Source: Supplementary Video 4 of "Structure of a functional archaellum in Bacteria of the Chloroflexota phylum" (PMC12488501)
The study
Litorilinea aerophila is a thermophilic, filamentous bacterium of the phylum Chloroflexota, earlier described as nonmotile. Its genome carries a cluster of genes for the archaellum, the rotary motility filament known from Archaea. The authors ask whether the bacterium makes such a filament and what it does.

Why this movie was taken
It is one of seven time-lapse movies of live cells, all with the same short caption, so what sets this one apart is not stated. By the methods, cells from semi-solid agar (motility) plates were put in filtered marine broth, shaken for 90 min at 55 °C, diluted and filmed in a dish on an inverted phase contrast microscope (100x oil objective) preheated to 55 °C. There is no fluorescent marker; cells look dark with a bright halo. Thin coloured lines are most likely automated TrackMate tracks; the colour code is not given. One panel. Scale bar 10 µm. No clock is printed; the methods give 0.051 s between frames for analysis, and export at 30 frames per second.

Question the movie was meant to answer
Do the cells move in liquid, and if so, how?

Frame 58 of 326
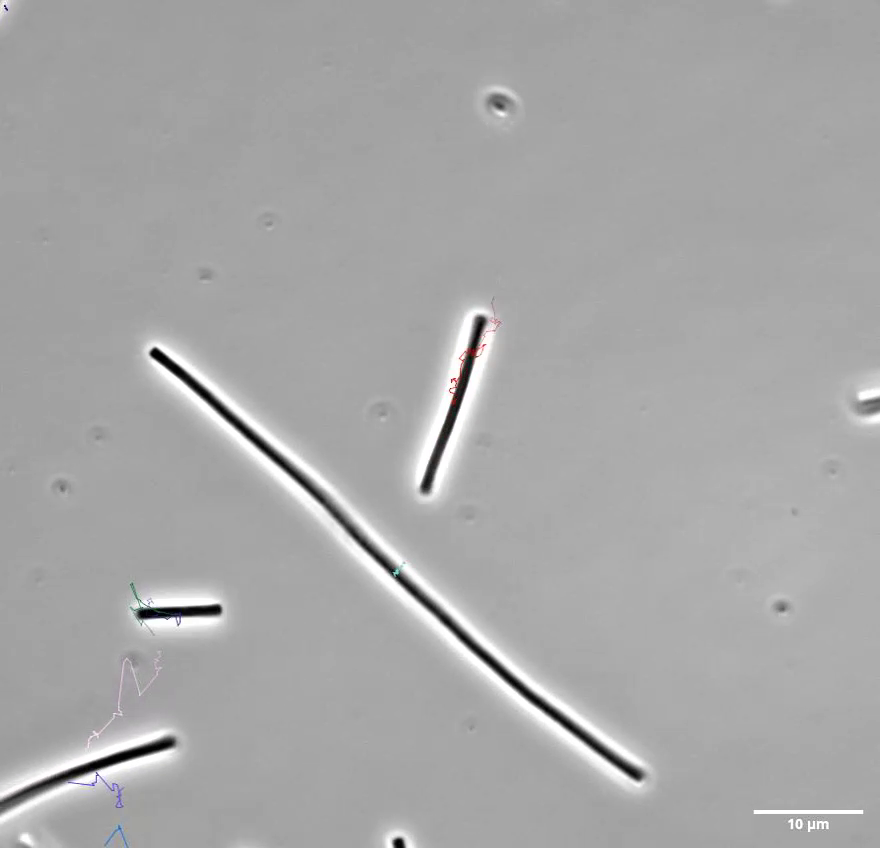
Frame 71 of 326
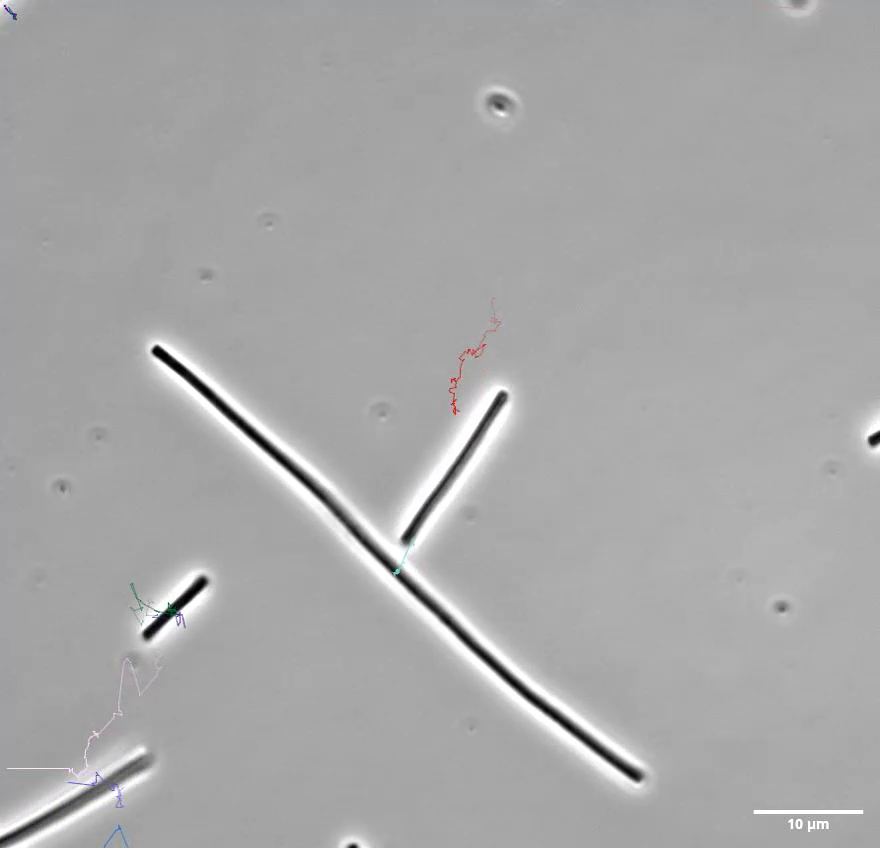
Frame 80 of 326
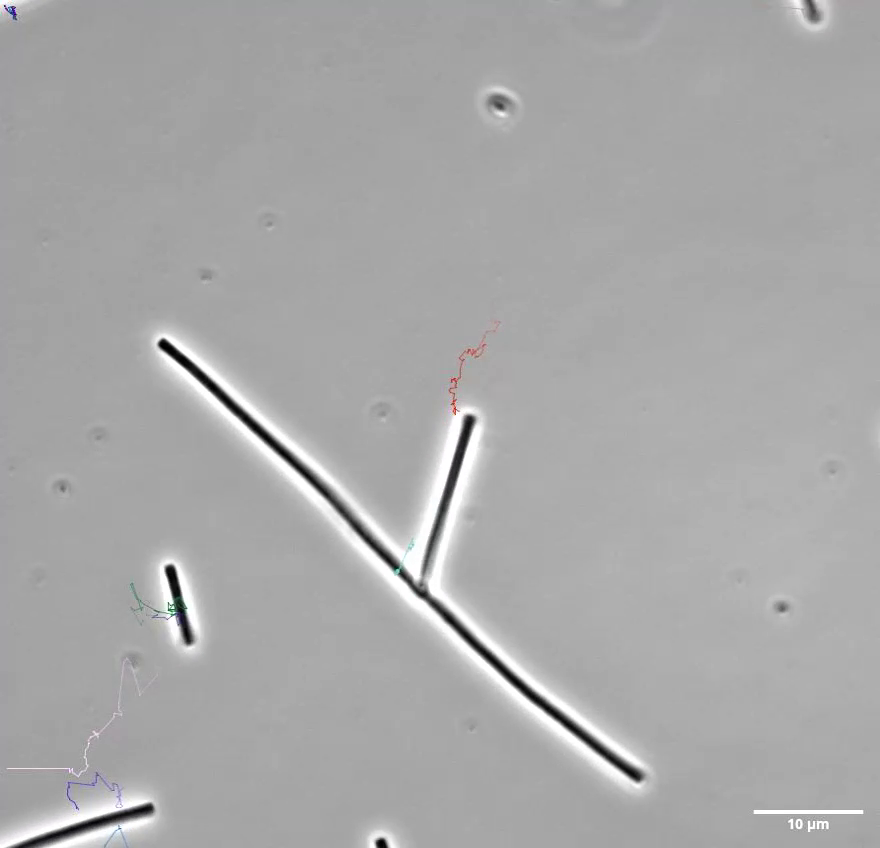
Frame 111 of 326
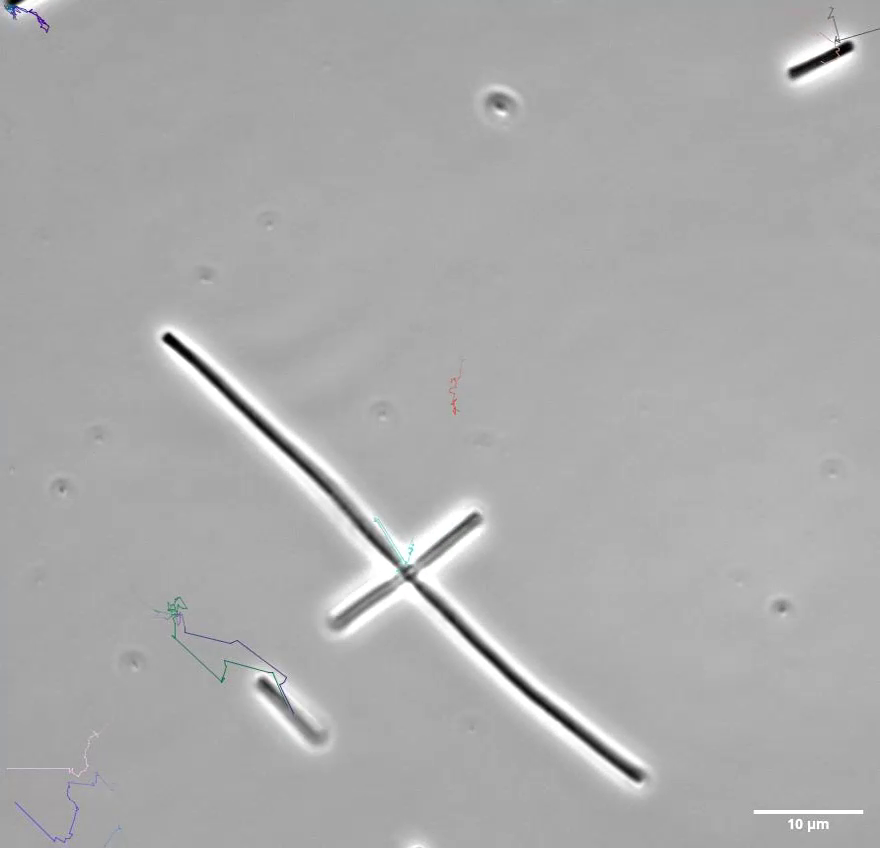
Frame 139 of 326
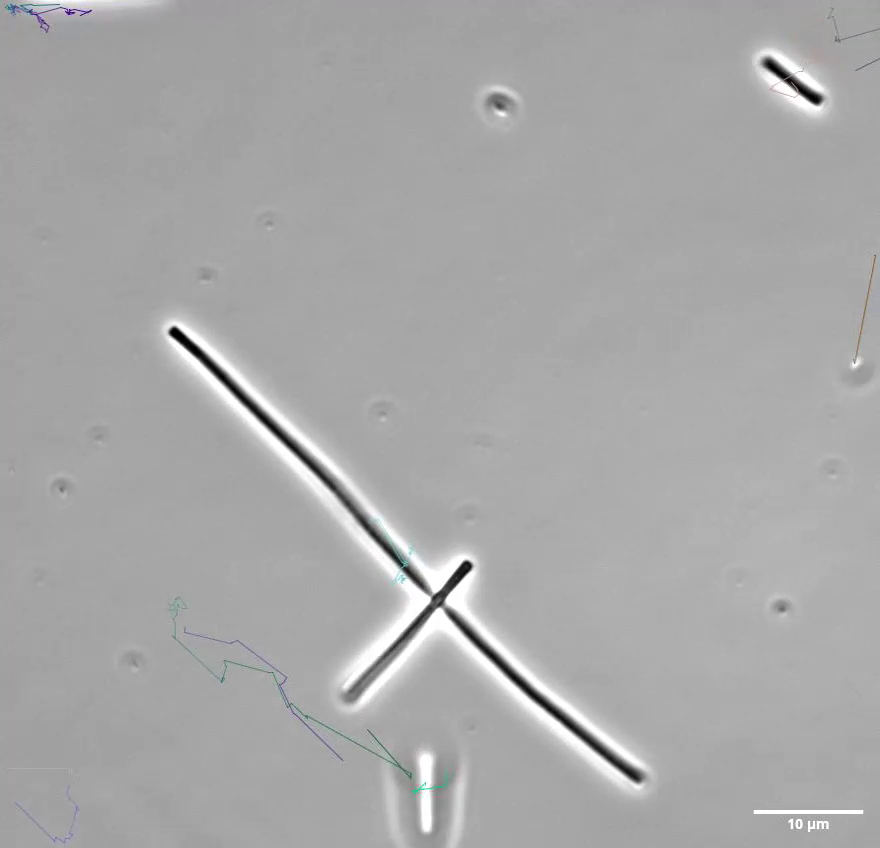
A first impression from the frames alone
Peak thrust looks similar whatever the chain length, as if each chain has few (polar) motors and not one per cell. Frames and notes give burst speeds near 20 µm/s (about 7 µm piece), 13-17 µm/s (13 µm chain) and 14 µm/s (16 µm chain). Slender-rod drag at a water-like viscosity for 55 °C (about 0.5 mPa s, no wall correction) converts all three to about 0.2-0.3 pN. The roughly 27 µm chain of Supplementary Video 5, near 10 µm/s, falls in the same range. If every cell in a chain pushed, thrust should rise with length and speed should hardly fall. My inference is that only a fixed small number of motors, perhaps at the chain poles, propels a chain, so filament breakage would convert the same motor into faster swimming. Few chains, selected peak speeds and unknown height above the glass make this provisional.

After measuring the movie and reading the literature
Longer chains do not push proportionally harder
In 20 tracked chains from six movies the implied swimming force rose, at most, less steeply than chain length, which fits the few end-mounted propellers already imaged by others, but the force varied several-fold between chains, so one constant push per chain is not shown.

The first reader compared the best bursts of four chains, found about 0.2-0.3 pN for each, and inferred a few polar motors per chain. The needed tests are counts of archaella per chain and swimming at known height; neither can be done here. I could test the scaling on more chains.

I segmented and tracked isolated chains in six movies and measured motion along each chain's axis, following a 51 µm chain in Video 3 by its tip. A stuck chain gave at most 0.2 µm/s, so the runs are real.

With fragments of one chain merged, 0.26 s peaks in 20 chains show speed falling with length (rho -0.47, p = 0.04) and thrust rising with slope 0.30 [-0.05, 0.58], median 0.21 pN. Nine of 20 lie in the claimed 0.2-0.3 pN band. Over 0.51 s only 2 of 20 do, and the range is 0.05-0.44 pN. Slopes at 0.51 and 1.0 s are 0.31 and 0.44, with intervals that include 0 and exclude 1. So thrust proportional to length is disfavoured and strict constancy is allowed but not shown. The 7 µm burst of nearly 20 µm/s is axial (frames 90-95) but halves over one second, during a change of focus.

Several results pull the other way. Removing one 44 µm pivoting chain gives slopes of 0.43-0.69 whose intervals exclude 0. A near-wall drag formula gives 0.76-1.21 on unmerged tracks. Eleven directional tracks give 0.81. The 51 µm chain sustains 6 µm/s. Short windows inflate the speeds of short chains, favouring apparent constancy.

The polar part is in print. The source paper's Fig. 4 shows polar filaments, on 53 of 95 rim cells, and its text links shortening with archaellation. A 2026 follow-up images a polar archaellum and reports breakage. The best reading is a few end-mounted archaella in varying number. Cause of the scatter and any speed gain from breakage are untested. Neither paper, in the passages read, relates thrust to length, so a weak sublinear trend is all that is left as new.

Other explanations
1. The same constant thrust in every chain (about 15%). For: slopes 0.14-0.17 for chains of 7 µm or more; 9 of 20 in 0.2-0.3 pN at 0.26 s. Against: 2 of 20 at 0.51 s; slopes above 0 without the 44 µm chain.
2. Thrust proportional to length, motors all along the chain (about 10%). For: near-wall slopes 0.76-1.21; directional tracks 0.81. Against: merged slopes exclude 1; reported archaella are polar.
3. Selection and noise alone, no length information (about 15%). For: few chains, chosen fields, short-window maxima. Cannot be excluded.
4. Drift (under 3%): stuck chains stay in place while neighbours move.
5. Gliding of the 51 µm chain: untested.

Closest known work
PMC12488501 (source, opened): polar archaella, short chains motile; same polar idea, no thrust or length scaling. PMC13319060 (opened), nearest: polar archaellum at a remodelled filament pole, and filament breakage; no swimming mechanics in the passages read. PMC12024892 (opened): archaellum thrust review, no chain scaling in the passages read. PMC6534597 (abstract only): constant torque of 160 pN nm in Halobacterium. PMC11539103 and PMC7940165 (openings only): flagellar number and arrangement models, not archaellated chains. Left as new: only a rough, sublinear thrust-length trend.

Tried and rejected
My first version called the claim refuted. It treated repeated fragments of one chain as independent and placed a 14 µm/s sideways maximum in the same window as the 20 µm/s burst; that maximum is at frame 102, a different window. Merging fragments weakened the case against constancy. Merging was by length and position and is a judgement. The crossing of the 16 µm chain over the long chain was viewed but not tracked, nor were chains cut by the frame edge. Count of archaella per chain cannot be done with these movies.

